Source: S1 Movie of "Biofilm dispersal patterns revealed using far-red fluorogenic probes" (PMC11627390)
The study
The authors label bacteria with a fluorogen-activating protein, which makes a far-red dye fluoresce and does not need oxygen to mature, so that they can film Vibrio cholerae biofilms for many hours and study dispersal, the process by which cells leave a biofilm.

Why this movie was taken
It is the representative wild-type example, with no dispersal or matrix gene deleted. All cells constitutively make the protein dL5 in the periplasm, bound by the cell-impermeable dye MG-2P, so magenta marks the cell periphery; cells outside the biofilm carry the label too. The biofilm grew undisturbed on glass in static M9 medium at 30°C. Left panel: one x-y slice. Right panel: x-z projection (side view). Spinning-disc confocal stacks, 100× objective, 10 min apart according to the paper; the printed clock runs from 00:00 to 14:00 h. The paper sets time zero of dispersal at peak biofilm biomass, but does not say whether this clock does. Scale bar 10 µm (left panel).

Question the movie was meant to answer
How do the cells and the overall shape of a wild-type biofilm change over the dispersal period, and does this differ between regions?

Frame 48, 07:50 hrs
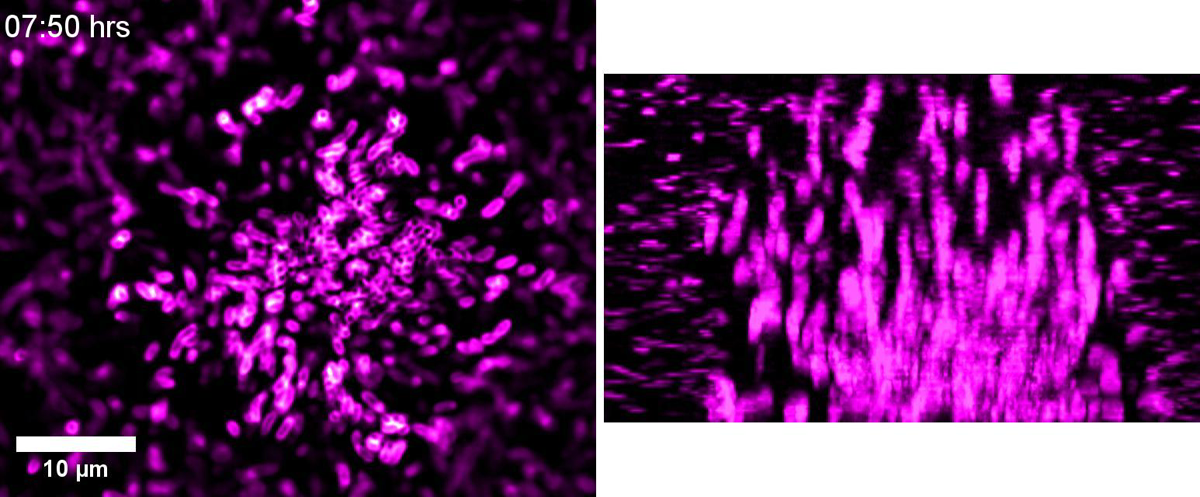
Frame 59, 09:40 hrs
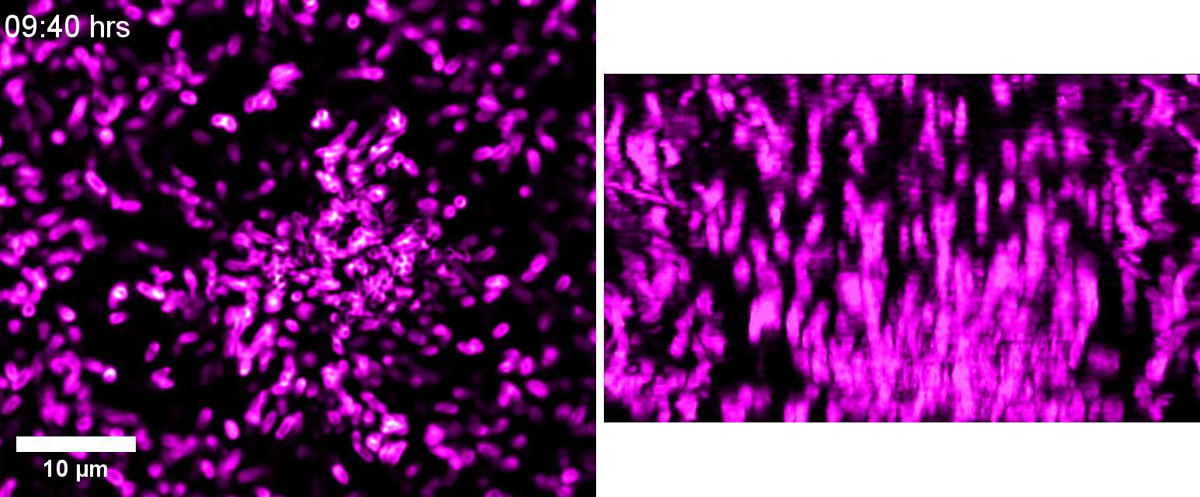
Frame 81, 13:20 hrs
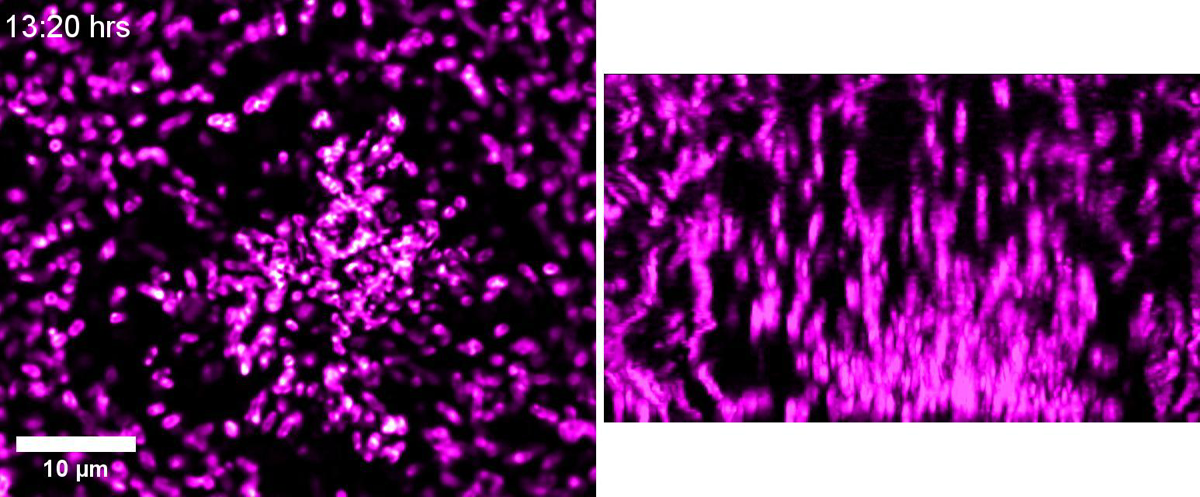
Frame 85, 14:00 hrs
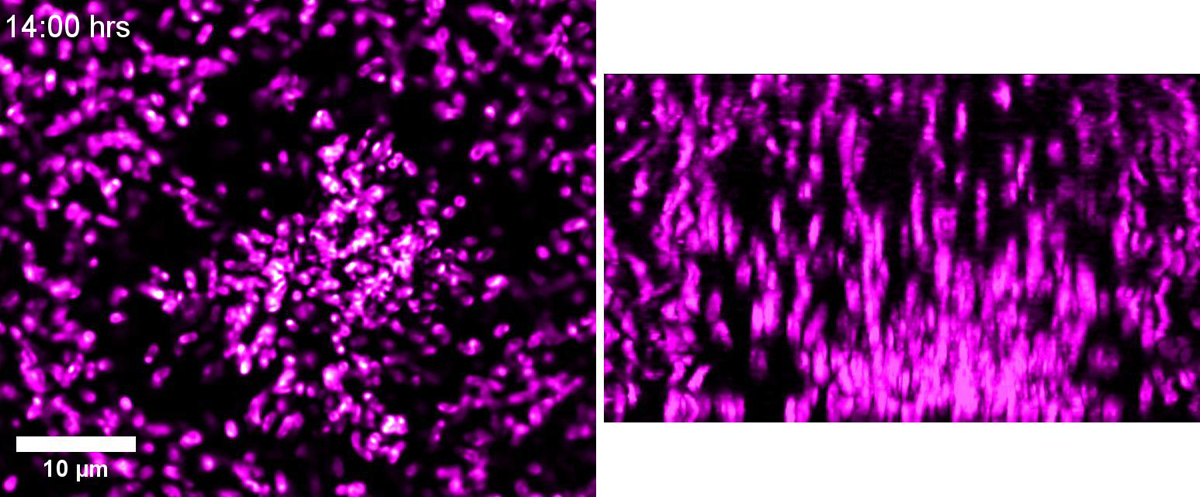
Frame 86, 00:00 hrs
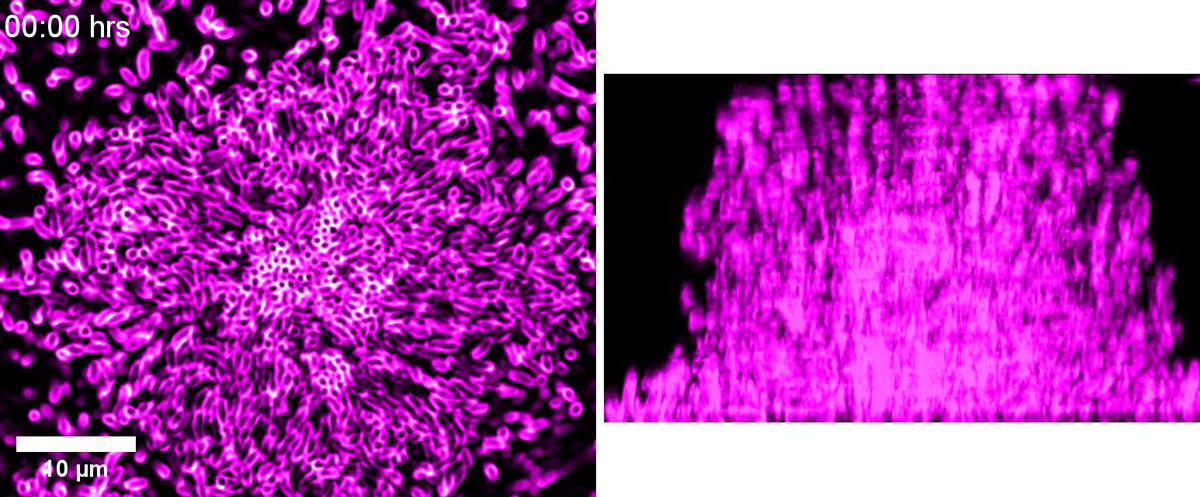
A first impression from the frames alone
Emptied biofilm footprint stays closed to drifting cells for over four hours. Seen: from 09:40 drifting cells crowd the surroundings, but a dark zone around and between widely spaced survivors stays almost free of them. My notes measured 1% or less there against about 20% farther out. The halo extends beyond the visible cells. Established elsewhere: VPS matrix excludes cells that do not make it. Inference: a cell-free matrix ghost still fills the former biofilm, so cells leave more completely than matrix does. Dispersal would then mean escape from the mesh, not its dissolution.

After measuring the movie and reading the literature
Emptied biofilm still shuts out drifting bacteria
In one wild-type cholera-bacterium biofilm that had lost most of its cells, a sharply edged and mostly empty space around the remaining cells stayed closed to the crowd of loose bacteria outside for at least four hours, possibly because leftover biofilm matrix, which was not stained, still filled it.

No matrix stain, bead or late-enzyme test exists here, so the cause of what follows is untested, and it rests on one wild-type biofilm.

As a Vibrio cholerae biofilm disperses, most cells swim off and a minority stay. The first reader noticed that loose cells do not wander back in. The pixels confirm this. The file is one 85-frame sequence looped four times. From 09:40 to 14:00 the surroundings are crowded with cells that are renewed between frames. Yet a zone of about 957 um2, three quarters of it empty, is occupied 0.1-0.3% of the time more than 1 um inside its edge, against 12-17% outside. A zone drawn on the first half and tested on the second gave 0.19% and 19.6%. Twelve cell-sized intruders were counted inside and 818 outside; ten of the twelve hug the edge and two are deep, both before 10:20.

Two details need correcting. A low-turnover zone is already mapped at 06:00, though cells still leave it then, so strong exclusion is shown only from 09:40. And it is about 55% of the peak dense area in view, not the whole footprint.

Why is the space closed? Stuck cells alone do not repel drifters: near four stuck blobs outside the zone, space is visited 18-20% of the time at 1.0-1.6 um; at equal distance from the 67 inside, 0.2-0.3%. A disc of 0.5 um radius can reach 80% of the void in-slice, but only 32% at 0.75 um, so a fence of survivors above and below the slice is weakened, not excluded. Cells left abruptly rather than fading. A residual matrix is the best inference. Against a polysaccharide-rich one, earlier work inferred little polysaccharide in non-dispersed delta-lapG biofilms.

The mutants help little. Three have closed zones full of cells with narrow gaps; delta-rbmA leaves no zone, but no survivors either. No other late wild-type movie exists.

The paper shows a void in Fig 1E at 15 h without comment, presumes a 'remaining matrix', and removes loose cells before analysis; Figs 2-5 plot only biofilm cells. Moreau and colleagues already write that dispersing cells leave a 'skeleton', presumably matrix, and that uncoated cells are excluded. What is left as new is the measured, lasting barrier in a dispersed wild-type biofilm. 'Escape, not dissolution' goes too far: about half the former area has reopened.

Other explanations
1. Survivors, including those above and below the slice, act as a fence (about 17%). For: connectivity falls to 32% at 0.75 um and 9% at 1.0 um clearance; no full stack to test in 3D. Against: 80% connected at 0.5 um; halo extends beyond survivors in this slice; only 4 isolated stuck blobs outside serve as control, but drifters approach them freely.
2. Unlabelled cells or lysis debris fill the void (about 12%). For: only labelled cells are visible; no brightfield. Against: abrupt loss without prior dimming, survivors stay bright. Abrupt lysis is not excluded.
3. Display, filtering or masking artefact (about 3%). For: the paper's analysis uses top-hat filtering and planktonic-cell removal. Against: drifters are plainly kept outside, survivors inside are sharp, thresholds 30-130 agree.
4. Flow or chemical repulsion (about 3%). Static culture; sharp, irregular, fixed edge. Not directly tested.

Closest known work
Nearest, passages opened: PMC11695861 (Moreau et al. 2025), same species. It says cells can exit a biofilm leaving a 'skeleton', 'which presumably is the intact or partially degraded VPS network', that cells without VPS coats are excluded, and that full matrix degradation is not needed for dispersal: almost the proposed idea. Differs: delta-rbmA background, VPS stain. Left as new: a measured, lasting, drifter-free volume in one dispersed wild-type biofilm.
PMC7768729 (Bridges 2020; passages opened): matrix digestion enables exit; little VPS in non-dispersed delta-lapG at 16 h. Bears against a VPS-rich remnant.
PMC5569112 (2017; abstract opening only): matrix osmotic pressure and cheater exclusion in growing biofilms.
PMC10746223 (abstract opening only): P. aeruginosa dispersion leaves central voids.
PMC5678073 (Singh 2017): cited by Moreau, not opened. Other invasion-resistance papers were not found by search and not opened.

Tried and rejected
Loops as repeats: exact copies. Radial profile: blurred the irregular zone, minimum only 0.17; replaced by turnover map. First cross-movie table misread scale bars in several movies; only a check used. My first stuck-cell control used a mask at 30% occupancy that includes chance-crowded pixels; outside occupancy then fell with distance (16% to 3%), so it was dropped for the stricter control in a check. Onset from swimming-period occupancy: not clean, so onset rests on turnover alone. Small unvisited pockets exist outside the zone too (two, 1.2 and 3.7 um2). 'No intruders': corrected to 12, of which 2 deep. Searches for re-invasion of emptied matrix found nothing closer.

